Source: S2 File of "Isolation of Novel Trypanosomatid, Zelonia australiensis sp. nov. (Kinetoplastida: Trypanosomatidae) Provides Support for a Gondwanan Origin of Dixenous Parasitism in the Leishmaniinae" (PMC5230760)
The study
The authors trapped biting insects near Darwin, in Australia's Northern Territory, and cultured parasites from crushed pools of them. A trypanosomatid (a flagellated protozoan), which they name Zelonia australiensis, came from female black flies, Simulium (Morops) dycei. They characterise it by light and electron microscopy, growth tests, DNA sequencing and phylogenetic trees.

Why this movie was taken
It is part of the morphological description of the new species, showing a live cell where the other images are mostly of stained or fixed cells. It shows a single promastigote (the flagellated culture form) in NNN medium, immediately after isolation from the flies and before any passaging. No treatment, stain or fluorescent marker is described; this is phase contrast, so grey levels and bright halos are optical. Single panel, 95 frames, 689 by 544 pixels. Frame interval, magnification and scale are not stated, and no clock or scale bar is visible. The background objects sit in different places in the first and last frames, so the field of view may have been moved. The paper does not identify the small round objects.

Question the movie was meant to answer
What do the shape and behaviour of a live, freshly isolated promastigote and its flagellum look like?

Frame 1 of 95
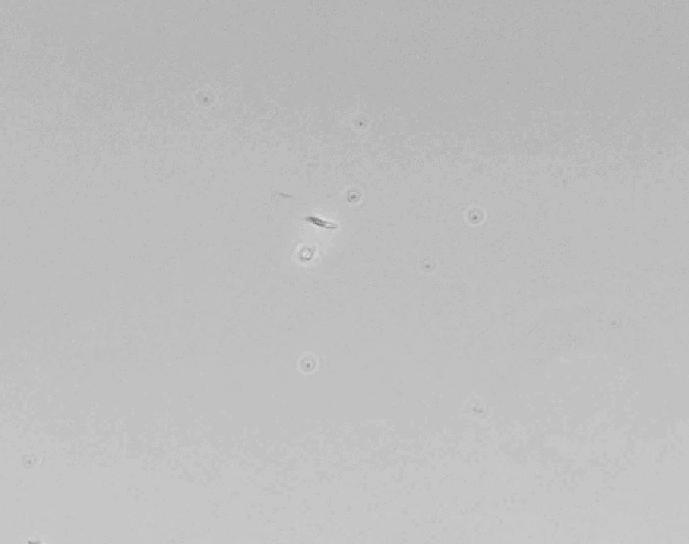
The subject is a single promastigote of *Zelonia australiensis*, a relative of *Leishmania* grown out of black flies and filmed alive before any passage. In trypanosomatids generally, a corset of microtubules beneath the membrane holds the cell in a stiff spindle, and one flagellum leaves a pocket at the anterior end. Dynein motors bend its axoneme, which is stiffened alongside by a paraflagellar rod. In related promastigotes, waves usually run from tip to base and pull the cell along flagellum first, while base-to-tip strokes turn it. In an insect gut, the same flagellum can also anchor the parasite to the lining. With no treatment applied, the movie tests how this body and flagellum behave together in a fresh isolate.

Here the promastigote is a slender, phase-dense spindle tapering at both ends, as expected if its cytoskeleton is intact. Its flagellum cannot be traced continuously. A faint, detached dark streak lies off one end and could be a stretch of flagellum in focus between blurred or out-of-plane parts, but it could also be separate material, so I cannot yet say which end is anterior. The nucleus and kinetoplast are not resolved, and one frame cannot show whether the cell is swimming. The round bodies nearby are unidentified.

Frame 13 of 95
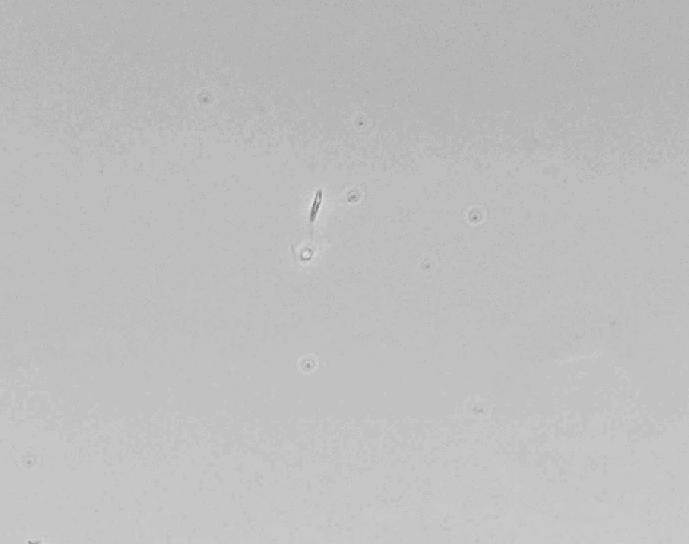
The promastigote is using its flagellum to turn on the spot rather than to travel. The faint streak in frame 1 now reads as part of this flagellum: by frame 2 it can be traced from the same end of the body, and by frame 5 it is longer than the body and curls into a hook, which identifies that end as anterior. The body swings anticlockwise by just over a quarter turn between frames 3 and 9, rocking back about 30 degrees at frame 6 before swinging on, while its centre shifts only about half a body length. It stays straight in sharp frames, as expected if the microtubule corset is resisting the load.

A strongly one-sided flagellar bend would push fluid unevenly and probably supplies the torque. This resembles the turning strokes of related promastigotes, but I cannot follow a wave well enough to give its direction.

By frames 9–13 the net turn has stopped, and the flagellum keeps changing shape beside the brighter of the two nearby round bodies. It may be touching or adhering there, or simply overlapping it; the round body does not visibly move.

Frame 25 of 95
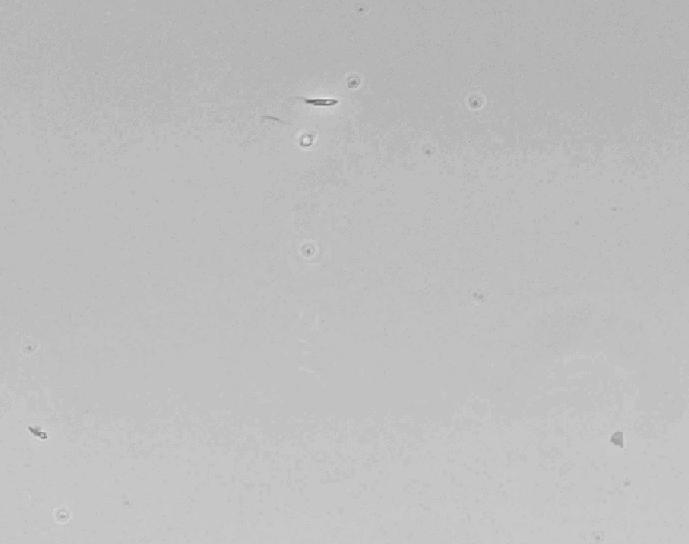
The promastigote reverses its turn and still goes almost nowhere. Between frames 13 and 25 its body swings clockwise by nearly a quarter turn. It goes in jerks, rocking partly back at frames 16, 20 and 22 by 20–40 degrees in a single frame step, before settling with the flagellum pointing away to one side. Measured against the round bodies, its centre moves only about a third of a body length; the large shift after frame 22 is shared by every object, so it is the field moving.

Rocking like this is what a long, beating flagellum should do to a light, rigid body: with almost no inertia, each bend yaws the cell at once and the opposite bend partly undoes it. Net turning probably means the bends are unequal. Swings this large from one frame to the next also mean that beats are missed between frames.

The flagellum lies clear of the bright round body by frame 17 and arches freely at frames 21 and 22, which argues against lasting adhesion there. At frame 25 its base and outer stretch show separately, probably because the middle is out of focus or blurred. Wave direction remains unresolved.

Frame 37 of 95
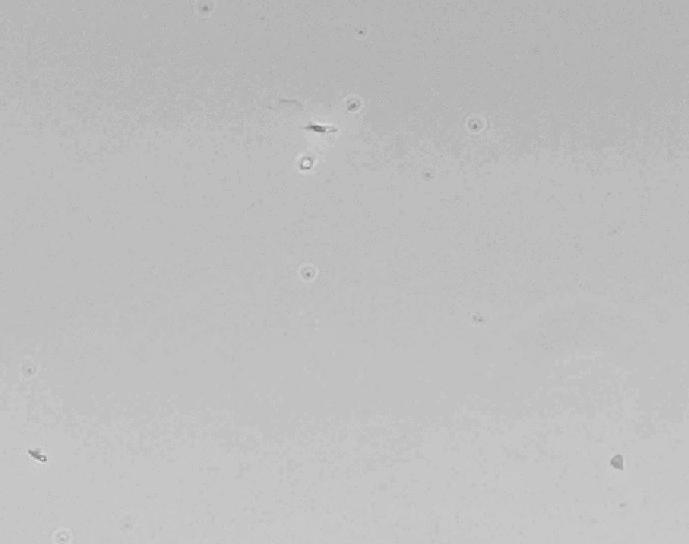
The promastigote now rocks back and forth without turning far in either direction. Its flagellum arches to one side at frame 29 and takes an S shape with the opposite bend near its base at frame 31, while the body tilts the opposite way by about 25–35 degrees. The rocking does not settle: the anterior end swings about 50 degrees clockwise between frames 33 and 34 and 40 degrees back by frame 35, yet the body ends near its frame 25 orientation. This is probably recoil: as the flagellum sweeps one way, drag turns the stiff body the other way.

The oppositely curved shapes fit a two-sided wave better than the single strong hook that accompanied the first turn, so the bends probably balance more closely here. Balanced bending alone does not explain why the cell stays put: its centre ends only about a tenth of a body length away. The waves may be too weak or irregular for thrust, or the body may be lightly held at the glass. In some frames the posterior is pale or offset while the darker anterior part stays sharp, which fits fast yawing within one exposure, though rolling or tilting could contribute.

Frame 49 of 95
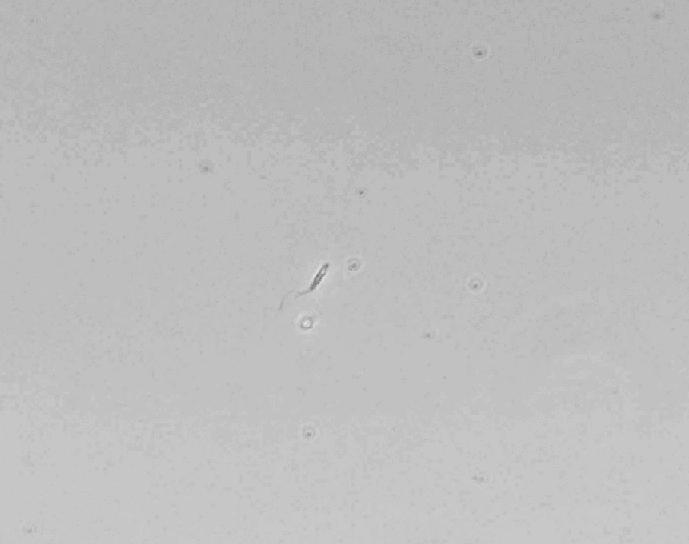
The promastigote switches from rocking to a large reorienting turn. Through frames 38–45 its anterior end swings clockwise by up to about 45 degrees, rocking by 10–20 degrees from frame to frame. Between frames 45 and 49 it turns anticlockwise by roughly 110 degrees, passing its starting orientation, yet ends only about a third of a body length away relative to the round bodies.

The fast part of the turn comes as the flagellum forms a tight, one-sided arch, sharply angled to the body at frame 47, which fits recoil from an asymmetric stroke. By frame 49 the flagellum has opened into a shallow S nearly in line with the body, while the turn continues; simple recoil does not obviously explain that part, so strokes between frames probably contribute.

The body looks short, with a faint, smeared posterior, at frames 41, 43 and 45, but is full length at frames 42 and 44. Such flicker fits fast yawing within one exposure, with the pivot nearer the anterior, better than contraction or slow tipping out of focus. The doubled flagellum at frame 39 is probably one flagellum caught in two positions, since sharp frames show only one. Such free pivoting argues against adhesion along the body, though a point contact remains possible.

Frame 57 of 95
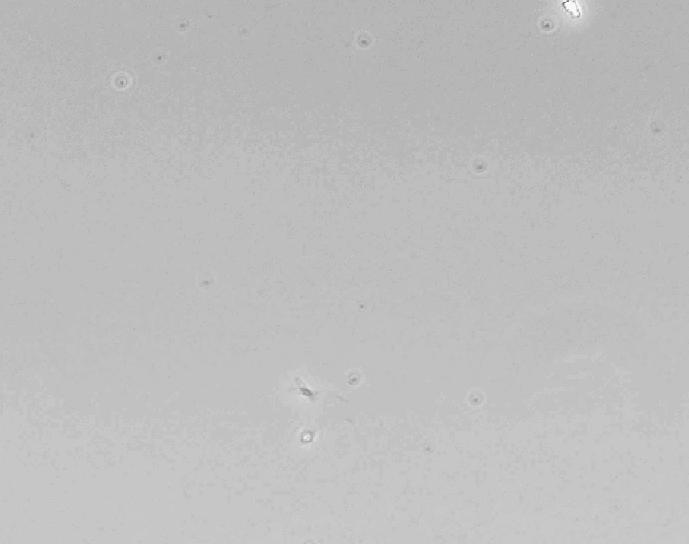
The promastigote carries its anticlockwise turn on by roughly another quarter turn, and still pivots rather than swims. It first rocks widely without net turning through frames 49–53, including a 40-degree swing between frames 51 and 52. Its anterior end then sweeps past the bright round body between frames 53 and 55, while its centre ends about a third of a body length away relative to the round bodies; the large jump after frame 54 is shared by every object.

The flagellum arches toward that round body at frame 50, and its outer part reaches or overlaps it at frames 53 and 54 as the body swings. It is clear again at frame 55 and hooks just above the body at frame 56. Brief tip contact could act as a pivot, but overlap at another depth is equally possible. The round body does not shift, so any hold was short-lived.

At frame 57 the posterior shows as two diverging ghosts behind a sharper anterior, and the flagellum as two faint streaks. The spindle was probably yawing fast enough to be caught in two positions within one frame, which also leaves its exact angle uncertain.

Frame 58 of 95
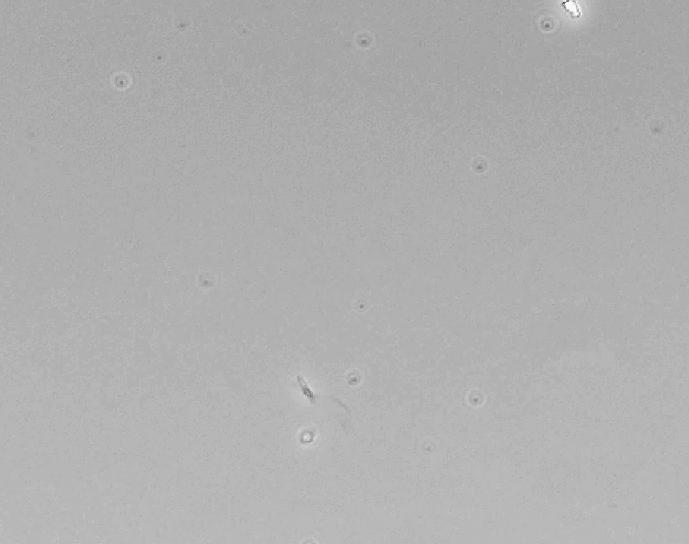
The promastigote stays in place as its flagellum forms a new one-sided bend, and the large anticlockwise turn pauses or slightly reverses. The faint streaks in frame 57 are confirmed as flagellum: it now arches out from the anterior end and curves back to one side, traceable for at least one and a half body lengths. It lies clear of the bright round body, supporting the view that any hold there was brief. The cell's centre hardly moves, so this bend produces no visible thrust.

The body outline can again be followed at full length as a straight spindle, probably tilted about 15–30 degrees clockwise, though its doubled outline in frame 57 makes that uncertain. Simple recoil from the outer flagellum sweeping the same way would turn the body anticlockwise, so bending nearer the base may also contribute. The whole field darkens and sharpens in this one step, so part of the clearer outline comes from imaging rather than from the cell.

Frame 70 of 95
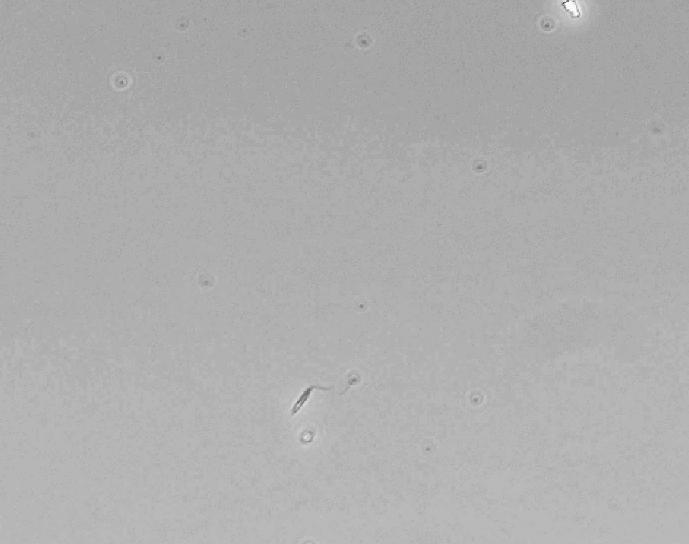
The promastigote resumes its anticlockwise turn after a brief reversal, still pivoting rather than swimming. Its anterior end tips clockwise by up to about 40 degrees between frames 61 and 62, then swings anticlockwise by roughly 130 degrees through frame 70, in jerks that partly rock back at frame 66. Relative to the round bodies, its centre ends only about a third of a body length away.

The flagellum forms a deep U with an opposite outer curve at frame 64, bends sharply across the body's axis at frame 65, appears nearly in line at frame 66, then sweeps toward the darker round body at frame 68, on the other side of the cell from the bright one it reached before. Because flagellum and body both swing anticlockwise overall from frame 64 to 68, simple recoil is not enough; strokes missed between frames probably add torque. At frame 69 the flagellum runs unbroken, in sharp opposite bends, up to the darker body, and at frame 70 its outer stretch still overlaps it. Brief contact could help the last part of the pivot, but the turn began before any overlap and the round body does not move, so contact is not needed to start it.

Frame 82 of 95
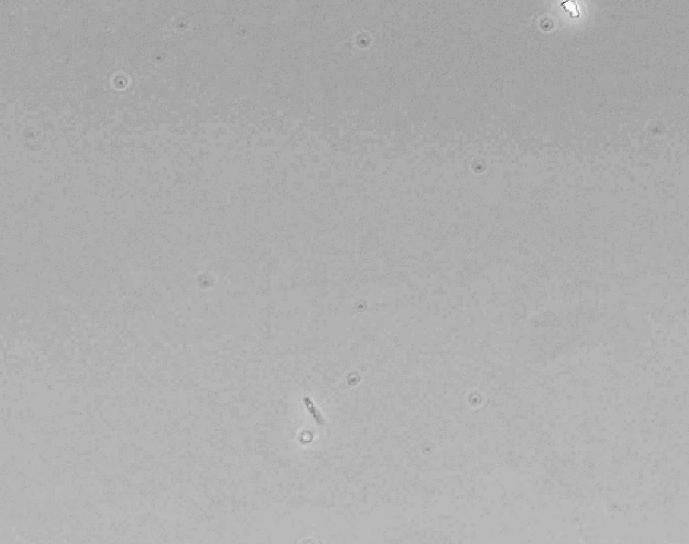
The promastigote keeps turning anticlockwise without help from either round body, and still does not swim away. By frame 72 its flagellum has come clear of the darker body, yet the anterior end goes on to swing roughly 100 degrees by frame 75, which weakens the idea that contact there served as a pivot. The flagellum trails out ahead at frame 74, then forms a deep arch with an opposite outer curve at frame 76 as the body rocks back about 30 degrees.

It still arches from the anterior end at frame 77, and a curled stretch lies beside the tapering end at frame 79, so the anterior can be followed through a step of about 60 degrees between frames 78 and 79. The turn totals about 245 degrees over the interval and roughly a full circle since frame 62, while the centre ends only about 0.4 body lengths away. Such sustained turning suggests a persistently lopsided beat, perhaps with drag from nearby glass.

From frame 80 the wide rocking stops and the turn slows to about 10 degrees per frame. The flagellum almost disappears and the anterior end hazes while the posterior stays sharp, so the front has probably tipped out of focus, or the beat has become weaker or too fast to resolve.

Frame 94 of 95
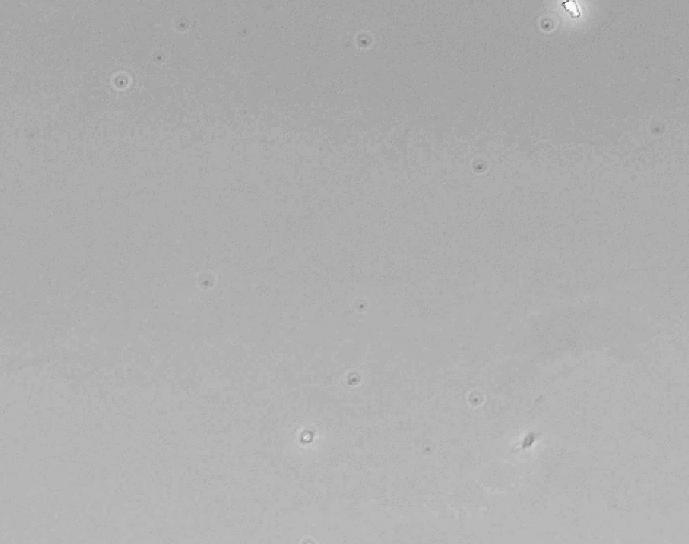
The promastigote switches from pivoting to swimming. Through frame 86 it turns smoothly anticlockwise almost on the spot, mostly by 5–10 degrees per frame and without its former wide rocking. It then passes the bright round body and travels about seven and a half body lengths by frame 94, by up to about 1.4 body lengths in one frame step. The round bodies stay put, so neither drift nor field movement carries it.

The anterior end leads: the darker front half and paler rear seen throughout keep that order at frames 89 and 93, and a faint streak, probably flagellum, lies ahead of the body in several frames, including 91 and 94. In Leishmania, symmetrical tip-to-base waves of about 20–25 per second pull the cell forward, while asymmetric base-to-tip strokes of about 5 per second rotate it (PMC7595685). A change from lopsided strokes to such a beat would stop the rocking before departure and probably drives this run, though no wave is resolved. Release from a light hold at the glass could also start it.

The path still curves anticlockwise, suggesting residual asymmetry or drag from a nearby surface; curved paths are also usual in Leishmania (PMC6737910). The short, hazy outline probably reflects tilt, defocus or motion blur. The earlier lack of travel was therefore not a fixed inability to swim, and any hold was temporary.

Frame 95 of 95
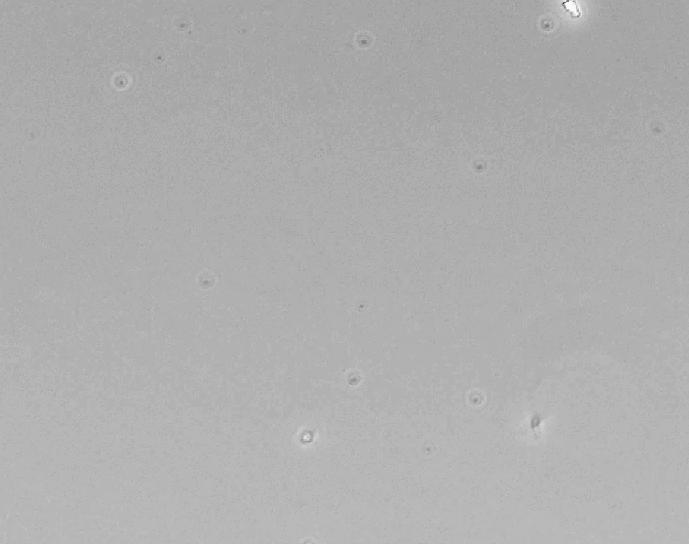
The promastigote is still swimming when the movie ends, so the run has not fallen back into pivoting. In this single frame step its centre advances by just over the length of its present, shortened outline, or about half a full body length, while the round bodies stay fixed. This is about half the previous step, but with the frame timing unknown it need not mean slowing. It heads toward where the faint streak lay in frame 94, and a fainter smear again lies ahead. That supports the streak being flagellum and the cell being pulled flagellum first, but the flagellum is not traced to the body, so neither point is proven.

The body's axis probably tilts about 10–15 degrees further anticlockwise, though its blurred outline makes that uncertain. This would fit the curved path, with a small asymmetry in the beat or drag from nearby glass as possible causes. The outline remains short and hazy, with only a faint trace behind, probably because the spindle is tilted, out of focus or blurred by its own motion.

Overall, this fresh isolate shows a stiff body and a long, flexible flagellum capable of both reorientation and travel. The wave direction that drives each remains unresolved.

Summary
The *Zelonia australiensis* promastigote works as a stiff spindle moved by one long, flexible anterior flagellum. In trypanosomatids generally, a microtubule corset keeps the body rigid while dynein bends the axoneme; here the body stays nearly straight in sharp frames while the flagellum hooks, arches and forms S shapes. For most of the movie the cell reorients without travelling, often rocking 20–50 degrees from one frame to the next. It turns anticlockwise by about a quarter turn (frames 3–9), reverses (13–25), rocks (25–37), then makes larger turns, mostly anticlockwise (45–57). After brief pauses and reversals, it turns through roughly a full circle between frames 62 and 82. Unequal flagellar bends probably supply this torque, since turning continues when the flagellum is clear of the nearby round bodies. From frame 80 the wide rocking stops, and after frame 86 the cell swims away, covering about seven and a half body lengths by frame 94, and is still moving at frame 95. A more symmetrical beat or release from a light hold at the glass could explain the switch.

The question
The movie answers the question partly. The live promastigote has a slender body tapering at both ends (frames 22 and 42) and one anterior flagellum, up to about one and a half body lengths long (frames 5 and 58). The flagellum forms hooks (5), arches (21, 29, 47) and S shapes (31, 49). The cell both pivots (3–86) and swims (86–95), probably flagellum first, since the darker anterior half leads and a faint streak lies ahead. The movie does not resolve wave direction, beat frequency, the nucleus or the kinetoplast, and without a scale or frame interval it gives no absolute size or speed. Large swings between frames and doubled outlines within them show that the beat outruns the recording. One cell cannot represent the isolate.

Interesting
1. The cell shifts from prolonged pivoting to a sustained run (86–95), and its rocking stops several frames before it leaves (80–86). This could be a search-like alternation of reorientation and travel, as in the runs and tumbles of metacyclic *Leishmania mexicana* (PMC8238501), or simply release from the glass. I am confident of the shift, but not of its cause. High-speed tracking of many cells, near and far from non-stick glass, would separate these.

2. The larger turns are mostly anticlockwise, and the run curves the same way. In *Leishmania* the asymmetric beat has a fixed polarisation (PMC7595685), so a built-in bias is plausible, but drag near a surface could also do this. Confidence is low with one cell. Tracking many cells at the upper and lower surfaces and mid-chamber, always from the same viewing side, would test it.

3. The flagellum reaches or overlaps two different round bodies, a bright one (frames 9–13, 50–54) and a darker one (68–70), but comes clear each time and moves neither. This could be brief contact or overlap at different depths; I favour no lasting adhesion. Three-dimensional imaging with inert beads, and identification of the round bodies, would test it.

